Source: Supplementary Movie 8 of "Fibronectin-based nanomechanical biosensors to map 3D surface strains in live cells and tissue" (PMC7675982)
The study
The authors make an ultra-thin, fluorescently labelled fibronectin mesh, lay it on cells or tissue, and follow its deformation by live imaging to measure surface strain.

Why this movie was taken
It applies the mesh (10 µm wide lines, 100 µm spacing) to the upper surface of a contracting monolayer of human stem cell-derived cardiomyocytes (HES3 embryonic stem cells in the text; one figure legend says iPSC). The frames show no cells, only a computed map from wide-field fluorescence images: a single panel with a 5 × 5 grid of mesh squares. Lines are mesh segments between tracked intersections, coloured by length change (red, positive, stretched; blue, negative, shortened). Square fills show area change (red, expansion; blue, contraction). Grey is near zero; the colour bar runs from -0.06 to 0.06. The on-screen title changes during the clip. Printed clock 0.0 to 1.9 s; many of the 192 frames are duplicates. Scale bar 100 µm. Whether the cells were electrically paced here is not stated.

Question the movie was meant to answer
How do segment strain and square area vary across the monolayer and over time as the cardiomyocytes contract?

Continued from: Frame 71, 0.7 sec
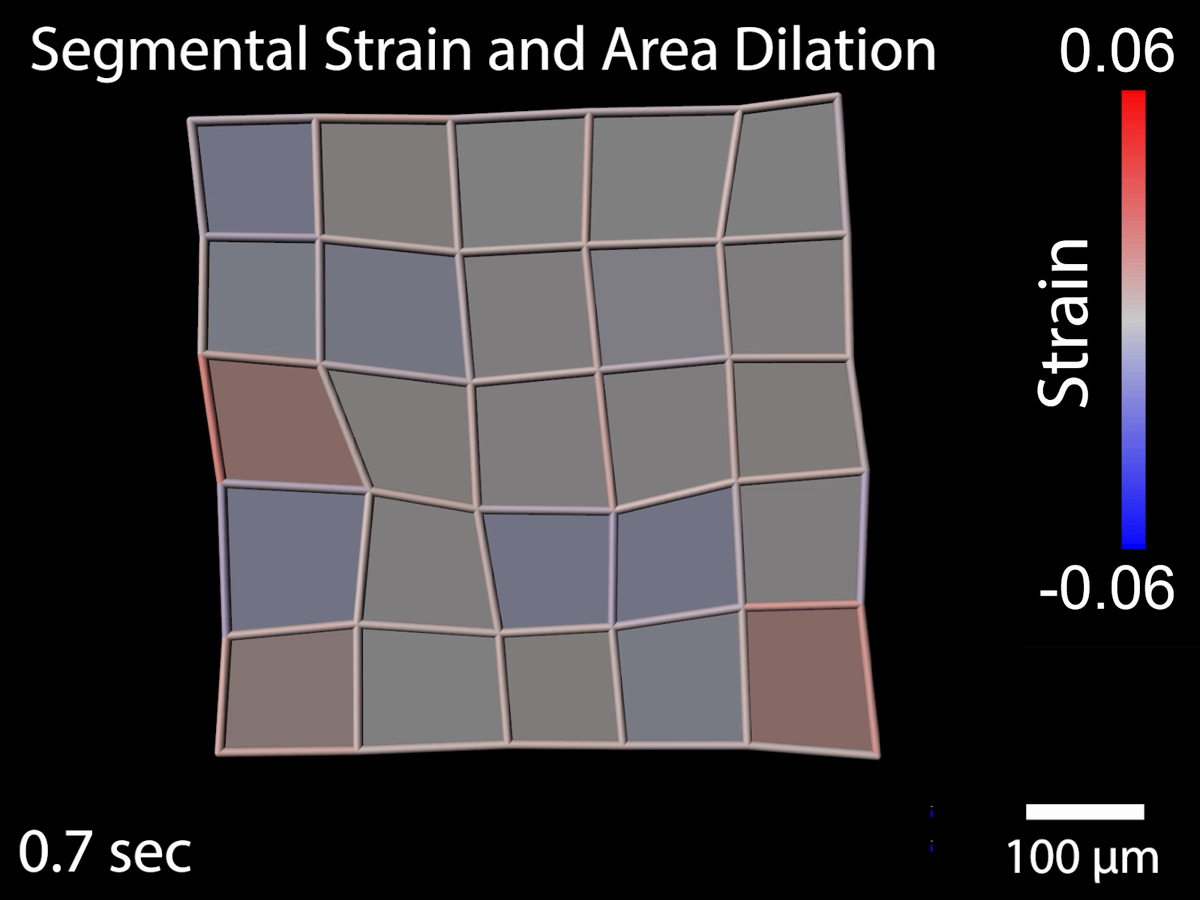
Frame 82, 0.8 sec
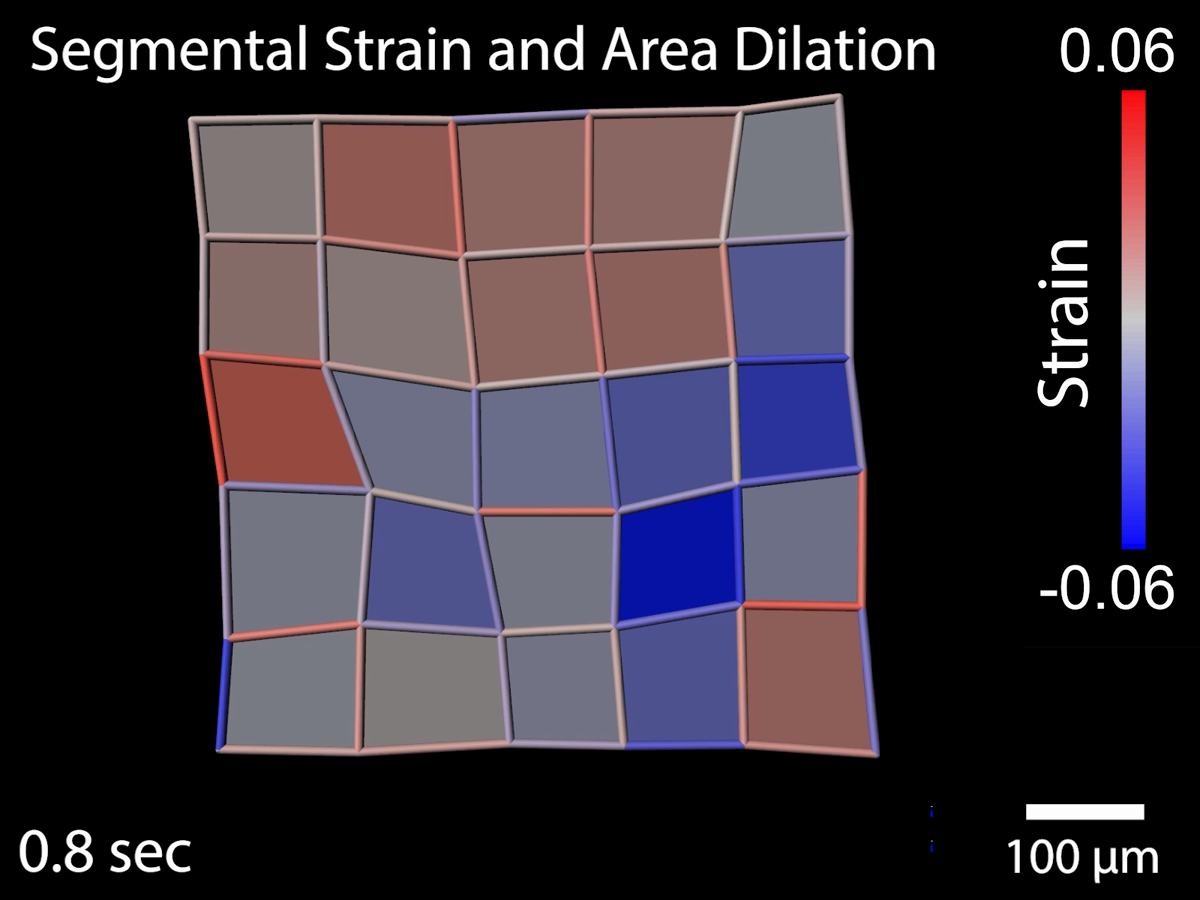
The sheet has started a second beat, because the old mosaic returns within one 0.1 s step. The interior member of the main contracting pair goes from about -0.5% to -5.5%, and its partner at the edge from near zero to about -4%. The square touching both again shortens along the shared sides and stretches along its other two. The interior block beside the cluster expands to about +1.5%. Fresh calcium release has probably re-engaged cross-bridges across the sheet, as the matching calcium movie supports.

Such repetition makes random tracking error an unlikely cause and points to stable differences in force, stiffness or myofibril direction, together with repeatable differences in activation timing. Onsets about 0.7 s apart give roughly 75–100 beats per minute, whether spontaneous or paced.

The small marginal stretches at 0.7 s were probably early signs of this beat: the edge square goes from about +1% to nearly +3%, and the corner square from about +1% to +2%.

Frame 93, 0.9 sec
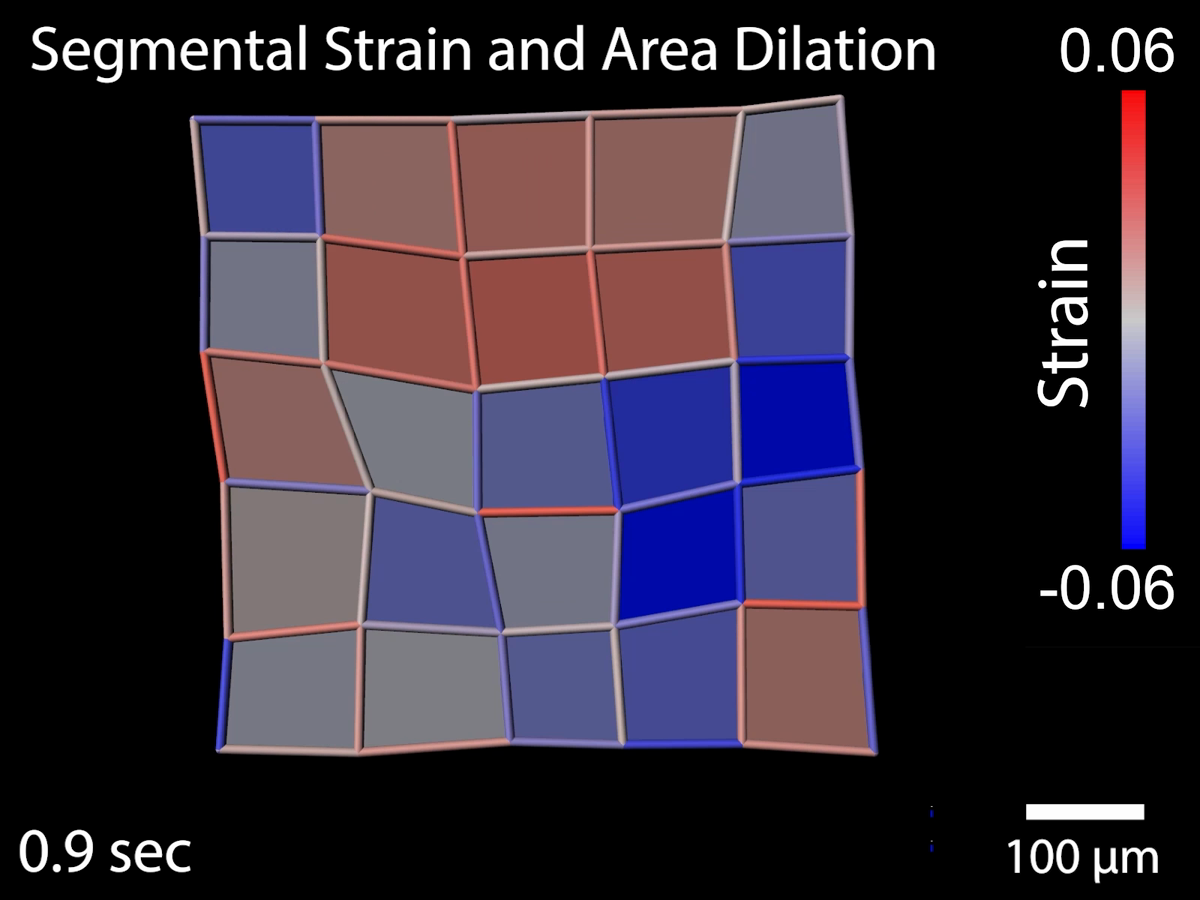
The sheet's second contraction is deepening, and late-acting tissue is joining in. The strong edge contractor goes from about -4% to just beyond -6% beside its still-saturated partner, and the square touching both on the interior side reaches about -4.5%. Here, continued cross-bridge cycling while calcium is still high probably adds shortening.

The far corner, near zero one step ago, drops to about -3%, and the edge square beside it goes from about +1% to -0.5%. This lag echoes the first beat and fits the later calcium rise there, rather than a difference in strength alone. A 2 µm error at one intersection would change a square's area by little more than 1%, too little to produce the corner's drop.

Three adjoining interior squares lying between these contracting regions now stretch to about +2.5%, probably because both sides pull on weaker or more compliant tissue. Meanwhile the stretched edge square on the corner's side of the sheet recoils from nearly +3% to +1.5%, so stretch is being redistributed inward.

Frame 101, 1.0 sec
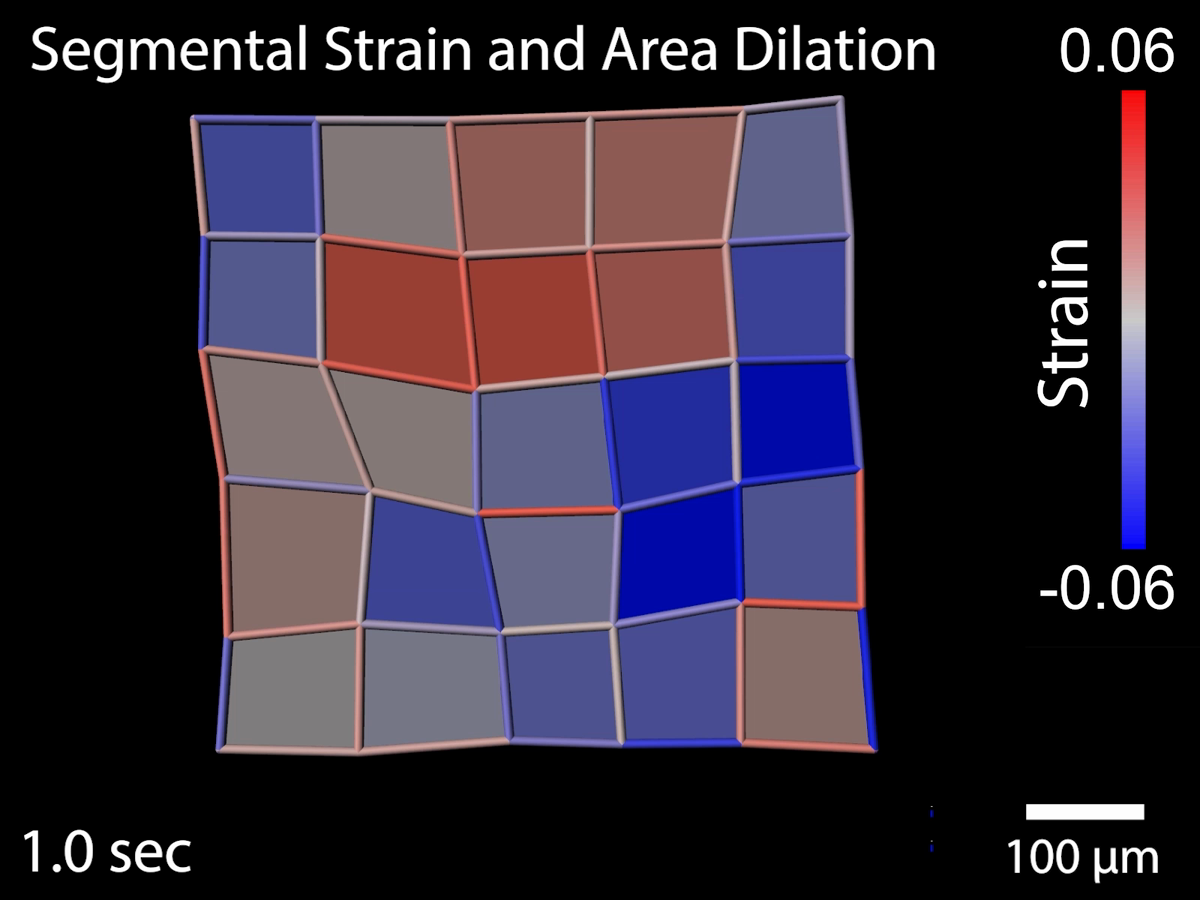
The sheet is near the plateau of its second contraction: the strongest contractors hold their area loss, two of them at or beyond the end of the scale, while late tissue keeps developing force. The edge square beside the far corner shrinks from about -0.5% to -2%, mainly as its outer side shortens, and a secondary interior contractor goes from about -2.5% to -3%. Stretch concentrates further in two adjoining interior squares, rising to about +3.5%, while the corner's expanded neighbour falls back toward its starting area.

The first beat passed through this same redistribution at 0.3 s. Its return 0.7 s later makes random tracking error or a one-off disturbance unlikely, and supports reproducible local delays in activation. The stretched pair is probably weaker or more compliant tissue, though misaligned myofibrils could also let it yield.

At the opposite corner, the outer side shortens from about -3% to -5%, nearly halving the square's expansion; active shortening is possible, but a shifted endpoint could contribute.

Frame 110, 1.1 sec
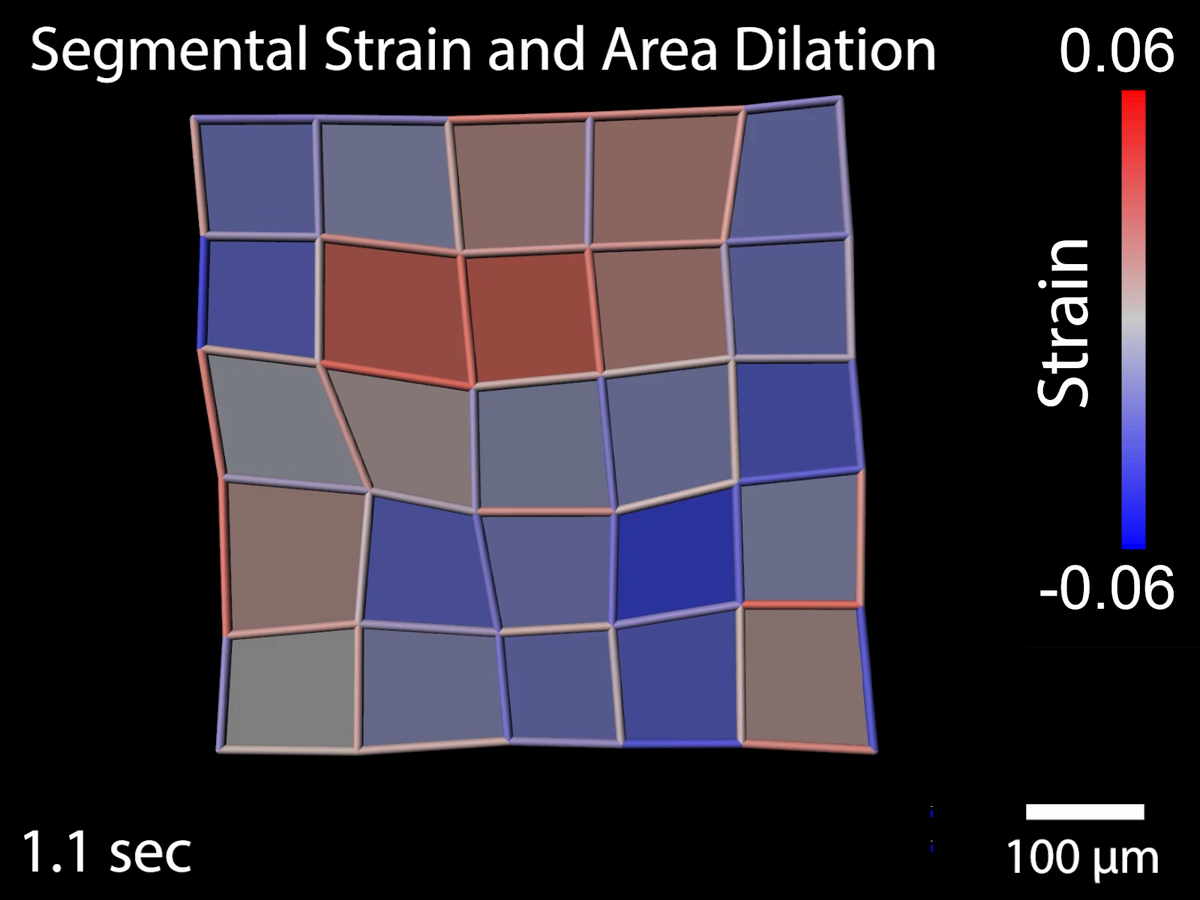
The sheet's main contractors have begun to relax while late tissue is still shortening. The edge contractor recovers from about -6% to -3%, its saturated partner to about -4%, and the interior square touching both from about -4.5% to -1%. The stretch in the neighbouring row falls by about 1%, as expected when the pull on it weakens. Calcium removal and cross-bridge detachment probably let elastic recoil begin here; in the calcium movie of this field, cluster calcium is already well down.

Near the far corner, the edge square instead shrinks further, from about -2% to -2.5%, and the corner's neighbour slips to about -1%, while the corner itself has started to recover. Calcium there is still about two thirds of its transient. This mixture of phases echoes 0.4 s and fits later activation, although small shifts remain within tracking error.

Recovery is further along than at 0.4 s, 0.7 s earlier. That need not mean faster relaxation: the calcium movie gives a period of 0.67 s, so 0.1 s sampling catches this beat slightly later in its cycle.

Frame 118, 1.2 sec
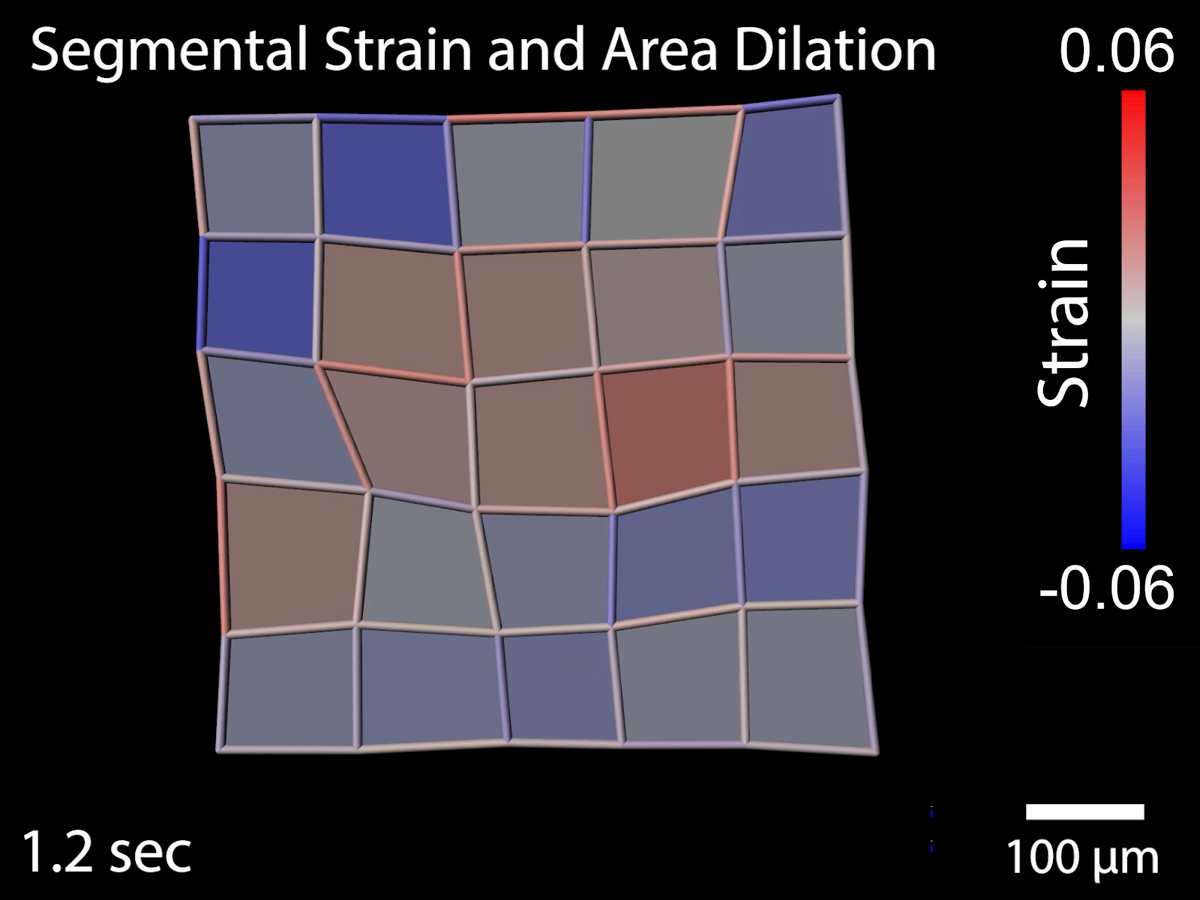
The sheet's main contractors now release abruptly, matching the first beat at 0.5 s, 0.7 s earlier. The edge contractor goes from about -3% to +1%, its interior partner recovers from -4% to about -1.5%, and the stretched interior pair recoils from over +2.5% to about +1%. Cross-bridges are probably detaching as calcium falls, removing the load on those neighbours.

The interior square touching both contractors swings from about -1% to +2%, mainly along one axis. Its partly contracted partner stays shortened along that same axis, so this tissue has probably relaxed first and is being pulled out. True elastic overshoot is less likely, because cell sheets are usually heavily damped.

Near the far corner, the edge square holds at about -3% while the corner relaxes. The corner's neighbour on the outer row shrinks to about -3%, with three sides now short of their starting length. Late active shortening is plausible there, because its calcium has not yet returned to baseline, although one mistracked intersection could contribute.

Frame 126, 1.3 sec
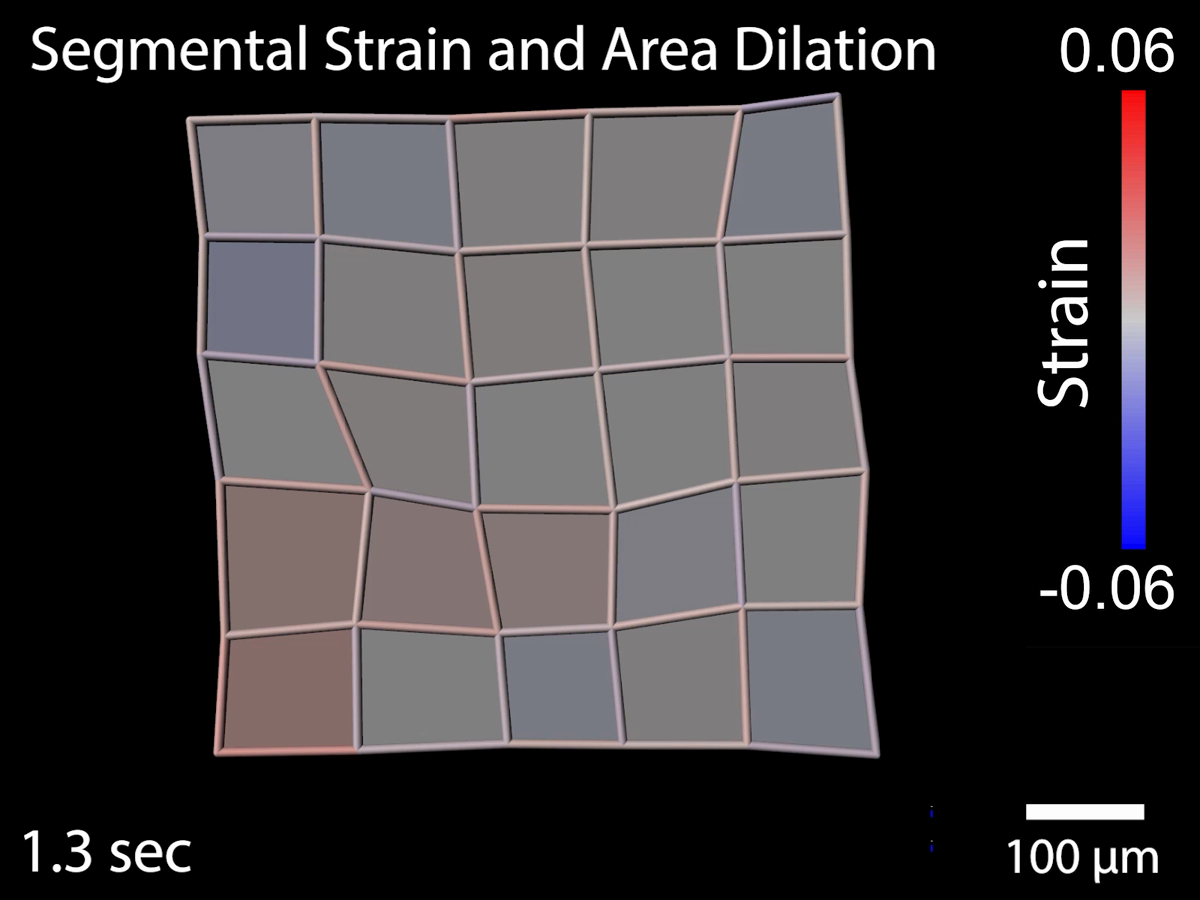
The sheet has nearly finished relaxing from its second beat, with the late tissue catching up. The edge square beside the far corner recovers from about -3% to -0.5% as its outer side regains its length, and the corner's neighbour on the outer row goes from -3% to within 1% of zero. Cross-bridges are probably detaching in these last active cells. The interior square that had swung to +2% falls to near zero as its shortened partner recovers from -1.5%. This fits passive pulling by that partner, though a brief overshoot would fade too. A second near-return to reference again argues for elastic deformation with little mesh slip.

One margin behaves differently: at the other end of the late square's edge, the corner goes from about -1% to +1%, along its outer sides, and three squares in the next row sit just above +0.5%. These shifts of about 1 µm are within tracking error. In the calcium movie, calcium is already climbing again in the main cluster and along this margin, so the next excitation has begun there, but the strong contractors have not yet shortened and these stretches cannot be tied to it.

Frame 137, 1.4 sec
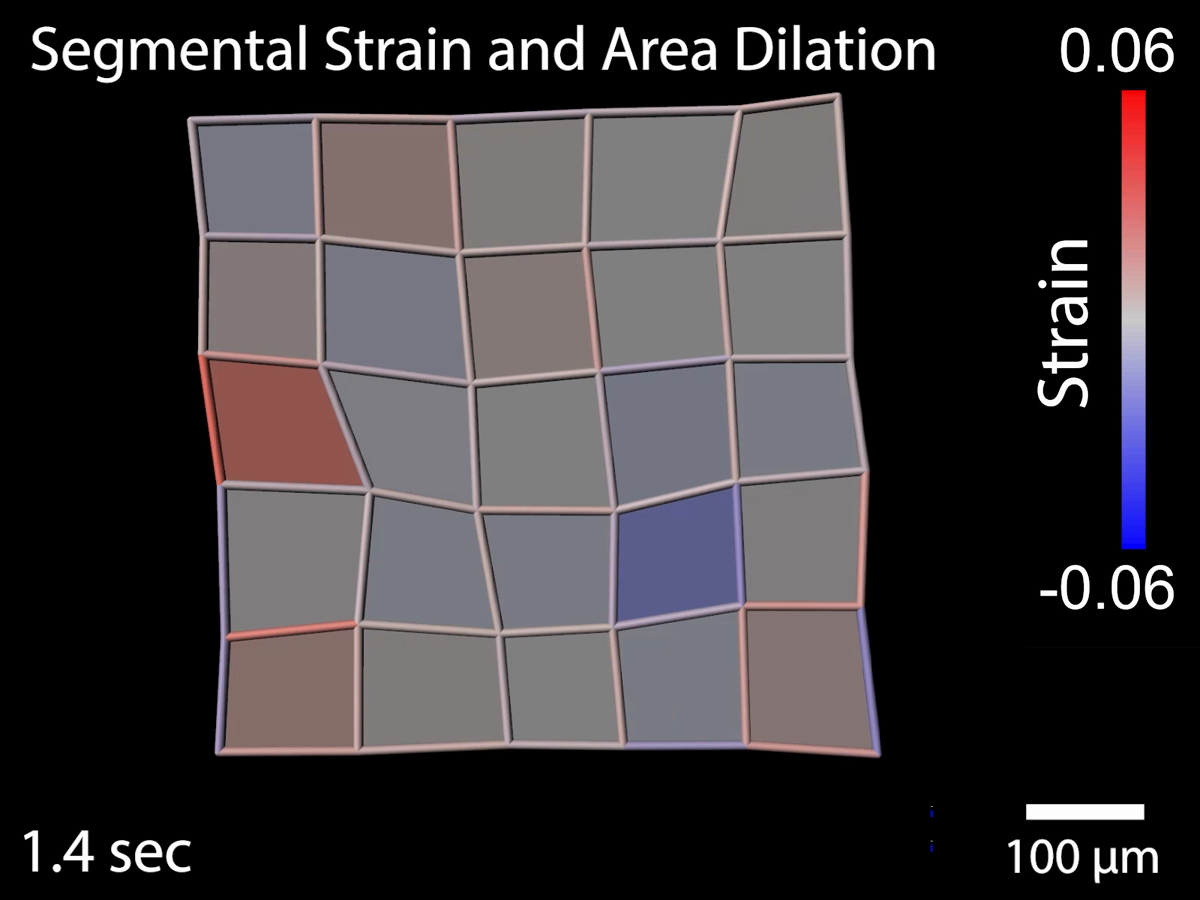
The sheet is entering a third beat. The main interior contractor goes from near zero to about -2%, its two sides along one axis shortening most. This is 0.7 s after the small marginal stretches that preceded the second beat and matches its rhythm. The calcium movie of this field shows calcium already raised across this cluster, so the strongest or earliest cells are probably shortening first while most of the sheet stays within 1% of zero.

The edge square next to the late square stretches from near zero to about +2%, mainly along its outer side, which lengthens by about 3%. Beyond it, away from the late square, the sides continuing that edge shorten by about 1%. The same site stretched at 0.7 s. Its own calcium is still at baseline in the calcium movie, so this stretch is probably passive, with earlier-activated cells pulling on tissue not yet active. Shifts of 1–3 µm at one or two intersections could contribute, however. The late square itself is no longer shrunken, so its relaxation looks complete.

